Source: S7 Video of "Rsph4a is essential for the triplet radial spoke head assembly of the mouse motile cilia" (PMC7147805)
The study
The authors compare wild-type mice with mice lacking Rsph4a, whose human counterpart is a primary ciliary dyskinesia gene. They film motile cilia in trachea, brain ependyma and oviduct, and examine cilia by cryoelectron tomography and immunofluorescence.

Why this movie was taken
It is part of the description of ciliary motion in each tissue. It shows live oviduct tissue dissected from an Rsph4a knockout mouse at postnatal day 21, in culture medium under a cover glass. Single panel, transmitted halogen light, 100x oil objective, high-speed camera; no fluorescent marker, so grey levels report only optical contrast. Oviduct cilia were recorded at 200 frames per second for 5 s; the movie file is stated to play at 10 frames per second. It has 100 frames; whether every recorded frame was kept is not stated. Original pixel size 0.082 µm; no scale bar or clock is visible in the frames seen, and any rescaling of the file is not stated.

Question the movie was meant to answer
How do oviduct cilia move in a mouse without Rsph4a: in what pattern, and over what distance?

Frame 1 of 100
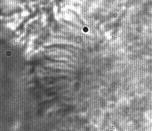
The oviduct lining mixes secretory cells with multiciliated cells, each carrying a tuft of motile cilia that normally drive fluid and, in mice, are needed for the oviduct to pick up the egg [PMC9257073]. Inside each cilium, nine doublet microtubules surround a central pair. Dynein arms slide neighbouring doublets past one another using ATP, and because the doublets are tethered, sliding becomes bending. Radial spokes reach from the doublets toward the central pair, and their heads, which include Rsph4a, are thought to relay signals that decide which dyneins pull and when, keeping the beat planar, with a strong stroke one way and a curled return. In human patients, RSPH4A mutations are known to disturb the central apparatus and often give rotating cilia. Here the axoneme lacks Rsph4a, so the test is whether dyneins still drive bending, along what path and how far the tips travel.

The knockout epithelium has nevertheless built cilia: fine, roughly parallel, gently curved shafts extend from the granular tissue toward the smoother medium, probably seen from the side. Their shared alignment suggests neighbouring cilia are at least similarly oriented, although overlapping shafts make single cilia hard to separate. Losing Rsph4a therefore has not prevented cilia from forming, but one instant cannot show whether they beat, rotate or stand still.

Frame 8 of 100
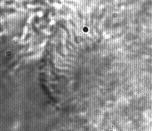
Dynein still bends these axonemes: without Rsph4a, the cilia are moving, and neighbouring shafts move together. The cilia facing the medium begin nearly straight and parallel. After the first few frames their outer portions swing toward the adjacent upper tuft, while the portions nearest the epithelium stay in place, so the shafts become hooked or S-shaped. The free edge of the lower tuft draws back toward the cells by a sizeable fraction of the visible shaft length, as expected if the shafts fold over. The granular tissue holds still, so the cilia are not being carried by drift.

The bend gradually changes along the row, and the upper tuft meanwhile pushes streaks out into the medium, so neighbours are probably at different phases, perhaps coupled through the fluid. If every frame was kept, this took about 35 ms. Active sliding therefore survives, but a side projection of part of a cycle cannot separate a planar stroke from rotation.

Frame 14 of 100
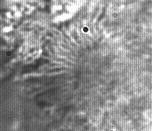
The folded cilia now reopen, so the axonemes without Rsph4a can reverse a bend as well as make one, probably because dyneins on a different set of doublets take over the pulling. The hooked shafts first lose their outer curl. Within a few frames they swing back out from their fixed bases into a fan of long, nearly straight shafts, and the free edge midway along the row moves into the medium by nearly half of the extended shaft length. Unfolding is patchy: a long straight shaft or bundle stands out midway along the row while its lower neighbours are still opening.

The upper tuft keeps long slanting shafts out in the medium for most of this, and they sweep across it. Only at the end do the parts nearest the row break into small spots and loops, which supports a phase difference between neighbours. Those spots may be cilia tilting out of focus or seen nearly end-on, which would fit a rotating path, but crossing shafts could look the same. If every frame was kept, reopening took about 30 ms. The row now reaches farther than it did in the first frame, so that frame had caught the withdrawal already under way, and a full cycle must be longer than the 65 ms seen so far.

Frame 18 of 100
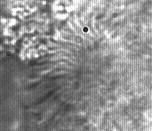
The opening swing now travels along the lower row, as if each cilium switches its bend slightly after its neighbour. Shafts that still leaned toward the upper tuft swing the other way from fixed bases, and their outer parts arch away from it. Farther down the row, folded cilia straighten into slanting streaks, while the long shaft that stood out midway tilts and changes little in reach. Hydrodynamic coupling could produce this order.

The upper tuft's last long, slanting shafts, already out in the medium, finish their sweep. Over the next two frames they withdraw, leaving a compact, sharp-edged cluster of bright spots and small rings. Many spots side by side look more like tips or shafts seen nearly end-on than chance crossings, which strengthens the case that cilia tilt out of the image plane. That fits rotation without Rsph4a, but a planar beat viewed obliquely could also foreshorten shafts; no single tip is yet traced around a loop. This took about 20 ms if every frame was kept.

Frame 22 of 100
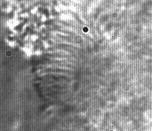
The lower-row cilia finish their swing away from the upper tuft and draw in again, so dynein in these Rsph4a-less axonemes seems to enter another bend without a long pause. A slender shaft or bundle midway along the row first reaches far into the medium. Its outer part is lost over the next two frames, and the free edge retreats by about a quarter of the visible shaft length. Cilia farther down shorten slightly later, leaving small hooks, while their bases stay parallel and anchored.

Unlike the fold around frame 8, these long shafts shorten without yet sweeping clearly back toward the upper tuft. Their tips may therefore be tilting out of the image plane, which would fit rotation, although a tight curl seen obliquely could look similar. The row's posture closely matches that of the first two frames, so one cycle takes about 20 frames: 100 ms, or roughly 10 Hz, if every frame was kept.

In the upper cluster, small rings give way to larger spots and curved segments that change little at the end, perhaps because crowded cilia are passing through a slower phase.

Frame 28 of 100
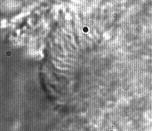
Dynein now folds the lower-row cilia back toward the upper tuft, much as around frame 8, so these axonemes without Rsph4a repeat a bend cycle. The shafts nearest the upper tuft tilt strongly, their outer parts swinging from anchored bases until many slope steeply. Those farther down turn the same way within a few frames, as the free edge draws back into a smooth arc. The shortening seen at frame 22 was the first part of this fold. Fold to fold takes about 20 frames, again roughly 10 Hz if every frame was kept.

The upper tuft is at a different point in its own cycle. When the row folded around frame 8, the tuft had long slanting shafts out in the medium. Now none reach out, and the cluster gathers into a blurred bright patch at its edge facing the row, probably as cilia bunch or change depth. The two groups therefore do not repeat in step, so either their phase relation is shifting or they beat at different frequencies. Changes in depth still fit rotation, but no tip traces a loop.

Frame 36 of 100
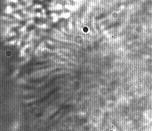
Dynein reverses the fold again, so the lower-row cilia reopen much as they did around frame 14. They stay folded for a frame or so, then a straight shaft or bundle midway along the row reaches into the medium. Shafts farther down lengthen next, while those nearest the upper tuft still lean steeply toward it and swing outward last, from fixed bases. By the end the row is a fan of long shafts, its edge farther out by nearly half of the extended shaft length. Opening therefore seems to start midway rather than run simply down the row, perhaps because fluid coupling releases less crowded cilia first.

Reopenings about 20 frames apart support roughly 10 Hz if every frame was kept. The upper tuft first pushes a blurred bright wedge outward. The wedge then lengthens and divides into short slanting segments, with the first long shafts reaching past it into the medium. The tuft is thus extending while the row extends, whereas at the previous reopening its long shafts were finishing their sweep. Its beat is falling behind that of the row. No tip traces a loop, so rotation remains unproven.

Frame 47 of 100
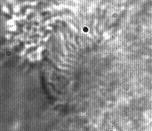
Dynein drives the lower-row cilia from full reach into another fold. Shafts beside the upper tuft first lose their lean and come nearly straight out. Cilia farther from the tuft then draw in, losing their long outer parts while the remaining shafts stay roughly parallel. After that the shafts nearest the upper tuft swing toward it from fixed bases and slope steeply. The free edge retreats by over a third of shaft length, mostly early, then nearly stalls as a smooth dark arc, perhaps crowded curled ends. Folded states about 20 frames apart again support roughly 10 Hz if every frame was kept.

The early shortening repeats frame 22 and comes before the clearest sideways sweep. Tilting through depth between in-plane swings would fit rotation, though curling would also shorten shafts.

The upper tuft sends long slanting shafts far into the medium around frames 37 to 43, then pulls back into a sharp-edged, spotted cluster as the row completes its fold. Its previous long reach was around frames 9 to 12, so it repeats after about 28 frames, near 7 Hz if every frame was kept. The tuft is slower than the row beside it. No tip can be followed around a loop.

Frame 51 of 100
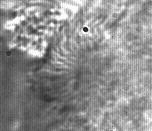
Dynein in the lower row releases the fold and starts another reopening, the third so far. The cilia stay folded for a frame or two behind their smooth dark edge. That edge then breaks up midway along the row, where shafts lengthen into the medium and swing from a steep slope to nearly straight out on fixed bases, while those hard against the upper tuft still slope steeply. The far end lags, still short behind a dark remnant of the arc. Opening from the middle repeats frame 36, so this order seems to be a property of the row, perhaps of local crowding or fluid coupling. The reopening comes about 20 frames after the last, consistent with roughly 10 Hz if every frame was kept.

The upper tuft stays compact, and its small spots and segments merge into broader bright patches, probably cilia bunching or changing depth. When the row was last but one at this stage, around frames 10 to 12, the tuft had long shafts out in the medium. The two groups are therefore not locked in a fixed phase, as expected if the tuft beats more slowly. The patches do not by themselves demonstrate rotation.

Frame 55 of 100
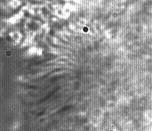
Dynein in the lower-row cilia carries the reopening through to a bend the other way, so these axonemes without Rsph4a still sweep to both sides of their resting line. A shaft or bundle midway along the row shoots into the medium first, mostly within two frames, then nearly stalls at full reach. The shafts beside the upper tuft swing away from it on fixed bases, closing the dark gap between the two groups; those midway along the row already arch over, while the ones nearest the tuft are still straightening. The far end opens last, its dark remnant breaking into slanting streaks. The posture closely matches frames 16 and 17; two cycles in about 39 frames again give roughly 10 Hz if every frame was kept.

In the upper tuft, which stays compact, one bright spot at the outer edge widens into a broken ring. This is probably a shaft end changing depth or a curled cilium; the ring is not itself a tip's path. The sideways sweep fits either a planar beat or half a rotation.

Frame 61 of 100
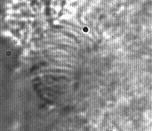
Dynein in the lower-row cilia begins another withdrawal, so these axonemes without Rsph4a enter their next bend after only a brief hold at full reach. The long shafts stay extended for about three frames while those at the far end fan out and slant. Then, mostly over two frames, they lose their outer parts from the middle to the far end, and the free edge draws back by roughly a third of shaft length into a dark arc. The shafts beside the upper tuft unbend from their arch to nearly straight, without yet sloping toward it.

This repeats frames 22 and 41, so shortening before the sideways sweep looks like a regular phase of the cycle. The row's shapes while withdrawing are not its opening shapes run backwards. Cilia therefore open and return by different routes, as expected of rotation, but also of a planar beat with a curled recovery.

The upper tuft pushes a narrowing bright wedge outward as its neighbours withdraw. A similar wedge came around frames 32 to 34, when the row was opening instead, so the tuft keeps its own slower rhythm. The broken ring at its edge collapses within three frames, with no tip traced around it.

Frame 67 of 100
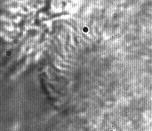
Dynein completes the fourth fold of the lower row, in the two-step order seen at frame 47. Cilia at the far end, already drawn in, move little farther behind their dark arc. The shafts beside the upper tuft then swing toward it from fixed bases, going from nearly straight to steeply sloped, mostly over three frames, and then slow. Folds near frames 8, 28, 47 and 67 put the beat at about 10 Hz if every frame was kept, so it stays regular without Rsph4a.

The upper tuft extends as its neighbours fold, as it did around frame 8 but not at the folds near frames 28 and 47. A small U-shaped hook at its edge gives way within a frame to a long, curved shaft or bundle, and by the end several parallel slanting shafts reach far into the medium. This third long reach comes about 28 frames after the one around frames 37 to 40, so the coincidence with the fold is what two groups beating near 7 and 10 Hz would produce. The hook suggests some of the earlier spots and rings were curled cilia, which weakens them as evidence for rotation, although shafts tilting into focus could look similar. No tip traces a loop.

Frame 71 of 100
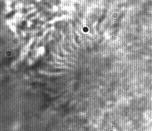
Dynein switches the lower row from fold to reopening for the fourth time. The cilia stay folded for about a frame. The midway shafts beside the upper tuft then swing from a steep slope to nearly straight out on fixed bases, mostly over two frames, and one long, gently curved shaft or bundle reaches into the medium. Cilia at the far end follow, their dark arc breaking into slanting streaks. This middle-first order matches frames 36 and 51, and reopenings 19 to 20 frames apart keep the estimate at roughly 10 Hz if every frame was kept.

The upper tuft keeps its long slanting shafts out through most of this and only begins to shorten them at the end, while a bright patch forms at its edge facing the row, grows and then holds. At the reopening around frame 51 the tuft was already compact, so the same stage of the row's beat again meets a different stage of the tuft's. The patch is probably cilia bunching or tilting through depth as they start to withdraw. Tilting would fit rotation, but bunching would not require it, and no tip traces a loop.

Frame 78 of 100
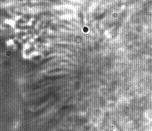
Dynein in the lower row completes the reopening and drives the opposite bend, as at frame 55. The free edge reaches about a third of the visible shaft length farther into the medium, mostly by frame 75, and then nearly stalls. The far end has by then become long slanting streaks, but shafts beside the upper tuft keep swinging from fixed bases, from sloping toward it to arching away. The row therefore sweeps away while extended, whereas it withdrew before sweeping back. These different routes could be a stroke and curled return, or a tilted rotation seen from the side, so the order alone cannot decide.

The upper tuft loses its long shafts by frame 75 and draws into a compact cluster. Spots and short segments at its edge join into a U-shaped outline. Its last compact, spotted states followed withdrawals around frames 17 to 22 and 46 to 51, about 28 frames apart, so this is a regular stage of the tuft's slower beat. The outline probably shows bunched, curled or tilted cilia, but not a tip's path.

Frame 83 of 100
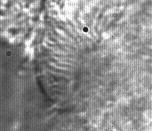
Dynein in the lower row ends the long reach and starts a fifth fold. The shafts stay extended for about a frame. Those from the middle to the far end then lose their outer parts, mostly over two frames, and the free edge draws back by about two-fifths of the extended shaft length into the familiar dark arc. Beside the upper tuft, arched shafts unbend and swing through straight to a slope toward it, on fixed bases. The withdrawal comes about 20 frames after the one near frame 60, so roughly 10 Hz still holds if every frame was kept.

This time the swing overlaps the withdrawal, and the two are clearest in different cilia. Part of the "withdraw, then sweep" order may therefore be phase lag along the row instead of one cilium's route.

The upper tuft's U-shaped outline persists for about three frames, then narrows into a bright wedge. It resembles the blurred bright patch of frames 25 to 28, about two of the tuft's own cycles earlier, and again no long shafts reach out while the row folds. That supports a recurring posture of bunched or tilted cilia, not a traced rotation.

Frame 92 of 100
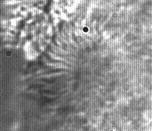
Dynein completes the fifth fold and then reverses it, so these axonemes without Rsph4a are still switching bend direction on schedule. Beside the upper tuft, shafts swing from a moderate to a steep slope on fixed bases until about frame 87, while cilia at the far end stay drawn in behind their dark arc. The arc then breaks up midway along the row. Within about four frames, shafts swing nearly straight out and the free edge advances by about two-fifths of the extended shaft length. Folds and reopenings again come about 20 frames apart, keeping roughly 10 Hz if every frame was kept.

During the fold, a faint slanting streak lies beyond the arc, probably a blurred cilium at another depth that has not folded with the rest.

In the upper tuft, the wedge opens into two slanting limbs joined at the tip, which then draw together into a growing bright patch. A similar bright wedge came around frames 31 to 33, two tuft cycles earlier, just before the tuft sent its long shafts out. Such a loop could be bent or converging cilia, so it still does not trace rotation.

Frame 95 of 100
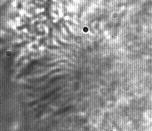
Dynein in the lower row carries the fifth reopening through into the opposite bend, so without Rsph4a these axonemes still sweep past their resting line on every cycle seen. Shafts beside the upper tuft, which sloped toward it, swing on fixed bases toward straight, while those midway along the row pass through straight to a gentle arch away. The far end, still partly drawn in at frame 92, becomes long, parallel slanting streaks. Most of this happens in two frames, about 10 ms if every frame was kept, and then the motion slows. The posture resembles frames 36, 56 and 75, keeping the beat near 10 Hz.

In the upper tuft, the bright patch breaks into small spots, short segments and a ring as its neighbours extend, and its lower edge begins to spread into the medium. Tuft and row extended together in this way around frame 36 as well, so a dense bundle probably fans apart or tilts through depth at this phase. The ring is a shape within one frame, not a tip's path, so it still does not establish rotation.

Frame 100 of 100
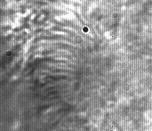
Dynein in the lower row ends the extended phase and starts a sixth fold, so without Rsph4a the axonemes are still cycling at the end of the movie. The shafts beside the upper tuft first unbend from their arch to nearly straight and parallel. The row's outer portions then disappear, mostly after frame 98, and the free edge retreats by about a third of shaft length. The steep slope of a full fold has not yet appeared, and roughly 10 Hz still holds if every frame was kept.

The upper tuft sends long slanting shafts past the row's edge, which then swing across the space the row is leaving. They went out while the row was still extended, as around frames 37 to 40 but unlike frames 8 and 66, when the row was folded. Four long reaches in the whole movie against five full folds below show that the tuft beats more slowly, near 7 Hz. At its border, a round spot stretches into a short oblique segment, as if a nearly end-on shaft tilted into the image plane. This is better evidence for out-of-plane motion than the static rings, though an uncurling bundle could look similar. Beating clearly persists, but with no tip traced around a loop, rotation remains possible, not shown.

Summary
In a normal cilium, dynein arms slide the doublet microtubules, tethers turn sliding into bending, and radial spokes are thought to keep the beat planar. This oviduct lacks Rsph4a, a spoke-head protein, yet its epithelium carries long, aligned cilia that bend throughout the movie. In the lower row, shafts fold toward the upper tuft around frames 8, 28, 47, 67 and 87. They begin to reopen around frames 11, 31, 50, 70 and 90, and are at full reach, arching the other way, around frames 18, 38, 57, 78 and 97. A sixth withdrawal is under way at frame 100. One cycle takes 19 to 20 frames. If every recorded frame was kept, that is about 98 ms, or 10 Hz, over 0.5 s in total. The bases stay fixed, so this is beating and not drift. The upper tuft beats more slowly: its long shafts reach into the medium around frames 9 to 12, 37 to 43, 64 to 70 and 96 to 100, about 28 frames apart, or near 7 Hz. Dynein activity and its rhythmic switching therefore survive without Rsph4a, but neighbouring groups do not share one rhythm.

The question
The movie answers this partly. The row's cilia bend back and forth in the image plane, to both sides of their resting line, at a steady rate. The free edge midway along the row moves in and out by nearly half of the extended shaft length. The camera's alternate-column pattern is still intact, so the file is probably not rescaled; at 0.082 µm per pixel the extended shafts project to about 4.6 µm and the edge moves about 2 µm. That measures projected reach, not one tip's whole path. Spots in the upper cluster (frames 18 and 22) and a spot stretching into a segment (frames 95 to 98) suggest some tilting out of plane, but curled or bunched cilia could look similar, and no tip is traced around a loop. Other authors summarise two abnormal patterns in Rsph4a knockout oviduct: anticlockwise rotation, and beating with small amplitude [PMC9257073, PMC9915723]. The companion knockout oviduct movie is captioned as rotation. The row's side-to-side beat here is therefore probably the small-amplitude pattern. I could not confirm that it is smaller than normal, because single shafts could not be measured in the companion wild-type oviduct movie, captioned as planar. That movie repeats about every 45 frames, so this row is not slower, although one movie each cannot establish a difference.

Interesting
1. The upper tuft and lower row beat at about 7 and 10 Hz side by side, so they drift in and out of step: the tuft is extended while the row is folded at frames 8 and 66, but while the row is extended at frames 38 and 97. The two rates are fairly sure; the cause is not. Weak fluid coupling, a different cell, or damage in dissection could each explain it. Measuring phase over longer recordings in wild type and knockout would show whether losing Rsph4a weakens coordination.

2. Reopening repeatedly starts midway along the row (frames 31 to 36, 51, 71 and 90). Local crowding or differences in basal-body orientation could set this order. I am moderately sure of the order, although overlapping shafts hide single cilia. Tracking sparse labelled cilia, then mapping basal feet by electron microscopy, would test it.

3. The row's shapes on reopening are not its withdrawing shapes run backwards, so the motion is not a simple rocking. Shafts often withdraw before the clearest sideways swing (frames 39 to 47 and 60 to 67), though the two overlap around frame 83. A curled return stroke, tilting through depth, or phase lag between cilia could each do this, and I am unsure which. Filming sparse tips from above, or with fast three-dimensional imaging alongside wild type, would separate them and test rotation directly.

